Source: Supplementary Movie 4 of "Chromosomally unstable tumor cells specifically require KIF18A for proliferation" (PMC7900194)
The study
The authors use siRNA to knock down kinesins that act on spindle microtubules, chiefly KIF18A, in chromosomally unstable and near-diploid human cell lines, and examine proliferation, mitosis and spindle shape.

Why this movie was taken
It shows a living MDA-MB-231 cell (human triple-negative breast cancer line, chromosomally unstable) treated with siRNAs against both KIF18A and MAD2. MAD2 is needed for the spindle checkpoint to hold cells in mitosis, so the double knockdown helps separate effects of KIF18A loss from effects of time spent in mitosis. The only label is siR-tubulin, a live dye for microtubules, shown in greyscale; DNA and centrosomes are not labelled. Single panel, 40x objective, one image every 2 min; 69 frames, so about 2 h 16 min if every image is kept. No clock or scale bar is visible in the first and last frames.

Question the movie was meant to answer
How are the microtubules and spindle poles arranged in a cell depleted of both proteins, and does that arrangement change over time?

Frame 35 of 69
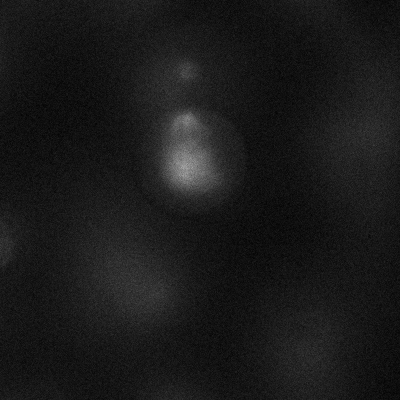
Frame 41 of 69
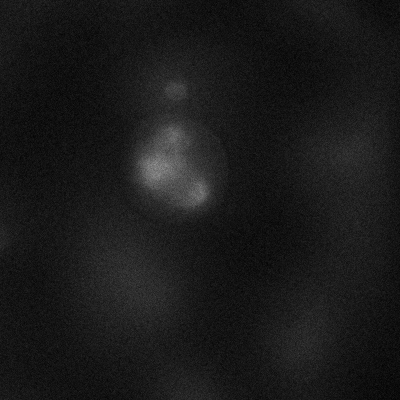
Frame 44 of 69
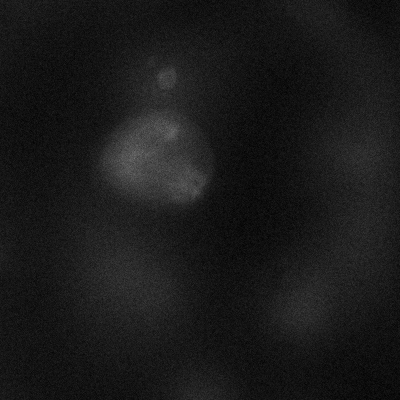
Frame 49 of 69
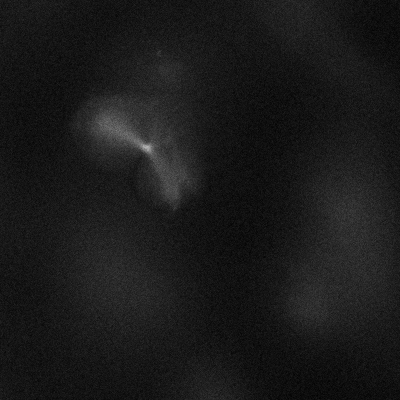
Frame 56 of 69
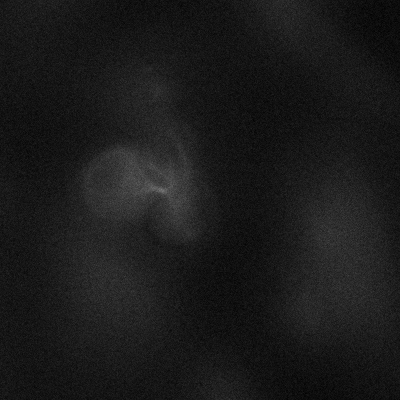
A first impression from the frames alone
A V-shaped three-pole spindle may have given a single cleavage because one pair of poles lacked an overlap zone. At 44-47 dense microtubule signal links the main pole to the apex pole and, more weakly, to the opposite pole, while the region between the apex and opposite poles stays dim. The cleft then isolates the main pole's side, and one knot forms with two fans on the other side by 51. Established: furrows form where antiparallel midzones and RhoA signalling are strong. Inference: two arms of one midzone were gathered into one midbody, and the weak third side failed to furrow. That would explain how three poles gave two daughters without pole clustering.

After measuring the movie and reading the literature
Three spindle poles, one cut, two cells
In one filmed tumour cell whose spindle showed three poles as it started to divide, only one cut formed, and the two poles with the weakest microtubule signal between them appeared to stay in the same daughter; why is untested.

The proposed cause cannot be tested here. There is no midzone marker, RhoA reporter, DNA or centrosome label, and no depth series. The one available check, whether the densest pole pair furrows first, came out against it: the first visible cleft is on the main-opposite side, although the main-apex side was up to 1.5 times denser. Haze from a cell above may hide an earlier upper notch.

What is seen is narrower, in one cell. After early pole splitting, three microtubule foci are separate at frames 41-45: a broad, blurred main pole, an apex pole and a pole near the opposite cortex. Midway between apex and opposite poles the signal is 22-28% lower than between main and opposite poles in five of seven frames, even when the chosen poles are moved by several pixels. In frames 41 and 45 the two cannot be told apart. The gap is dim, not empty, and at 42-44 the 'V' is partly one broad fan. The apex-opposite pair does not lengthen, while main and opposite separate by about half.

One cleft cuts off the main pole's side. A single knot forms at 48-49 with a strong fan to the opposite pole and, from 50, a faint upward fan; one bridge and two daughters remain. Dark round zones suggest two nuclei in the right daughter, but the upper one rests on the eye: an automatic search did not confirm it. By 46-47 the apex pole is the tip of a bar that becomes the bridge, so coalescence before cleavage, which the first reader named as a refutation, is not excluded.

In Supplementary Movie 3 (KIF18A siRNA alone), four poles also give one furrow and two daughters: two of two multipolar divisions seen. The density pattern is mixed there. Three of four pairs cut by the furrow brighten and one of two uncut pairs fades, but one cut pair stays dim, as dim as or dimmer than the other uncut pair at the end. Movie 1 is an ordinary bipolar division.

Figures 4 and 5 and the text read do not show division outcomes of multipolar cells; the peer review file was unreadable and other figures were not opened. The nearest paper opened, PMC2719800, already reports that 40-67% of CIN colorectal cells with multipolar segregation fail to complete cytokinesis. What is left is a per-pair description in one cell with partial agreement in another: a new case of a known kind.

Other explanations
(1) Pole coalescence or loss: A collapses into the M-A bar before furrowing, so the division is functionally bipolar. FOR: M-A shortens (50 to 40 px, f46-47), A becomes the bar tip and no A focus is detected after about f48; the source paper shows extra poles of fragmented PCM without centrioles; PMC2719800 proposes coalescence as common. AGAINST: three foci are still separate at 41-45, and a new fan and void appear in the upper lobe at f50-53. About 0.3. 
(2) Projection and focus: the cell rotates at f24-30, when four foci are arguably visible; M may be two poles stacked in z, or an A-O midzone may lie out of plane. FOR: M is broad and blurred, single plane. AGAINST: nothing decisive. About 0.2; can be true together with the main reading. 
(3) Furrow placed by asters, pole spacing or cell geometry, with bundling following ingression. FOR: the furrow cuts off the pole that moves farthest; a cleft is visible before the dense knot. AGAINST: nothing measured. As the causal account about 0.35. 
(4) Noise or display artefact: excluded for f42-44 and f46-47; not excluded for f41 and f45 as to A-O versus M-O.

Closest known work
NEAREST, opened by passages: PMC2719800. Live CIN colorectal cells: in most, one furrow forms; 40-67% of CIN cells with multipolar chromosome segregation failed to complete cytokinesis. Same: multipolar anaphase with missing furrows. Different: chromosome segregation was scored; no comparison of microtubule density per pole pair in the passages read. Left as new: only the per-pair density description, in 1 cell, with partial agreement in a second. 
PMC2289843 (opened by passages): fixed cells; AURKB at the midzone in bipolar anaphases, and at the midzone plus some chromosomes in 76% of multipolar ana-telophases. No link to which furrow fails in the passages read. 
PMC9016623 (abstract only): multinucleate Dictyostelium, unilateral furrows start where asters are absent; fits rival 3. 
PMC5177604 (abstract only): ECT2 at the membrane, not midzone recruitment, is essential for cytokinesis; weakens a need for midzone strength.

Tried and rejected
Ring and same-radius comparison around M: at f42-44 the arms are not separable from the bisector out to 25-30 px, so this went against two discrete arms. Automatic peak finding recovers three foci at 43-44 but adds bar peaks from 45 and loses A by about 48. The fixed-threshold outline is cut by the neighbour's haze at the upper edge through f49 and cannot time the upper notch. The automatic search for dark voids in the right daughter mostly picked the halo beside the bridge at f52-54, so it did not confirm the upper void; a lower-right void is found at f61-63. Movie 3 pole pairs gave one clear exception and a brightening uncut pair. Literature searches for furrow failure in tripolar cells returned no per-pair midzone study.

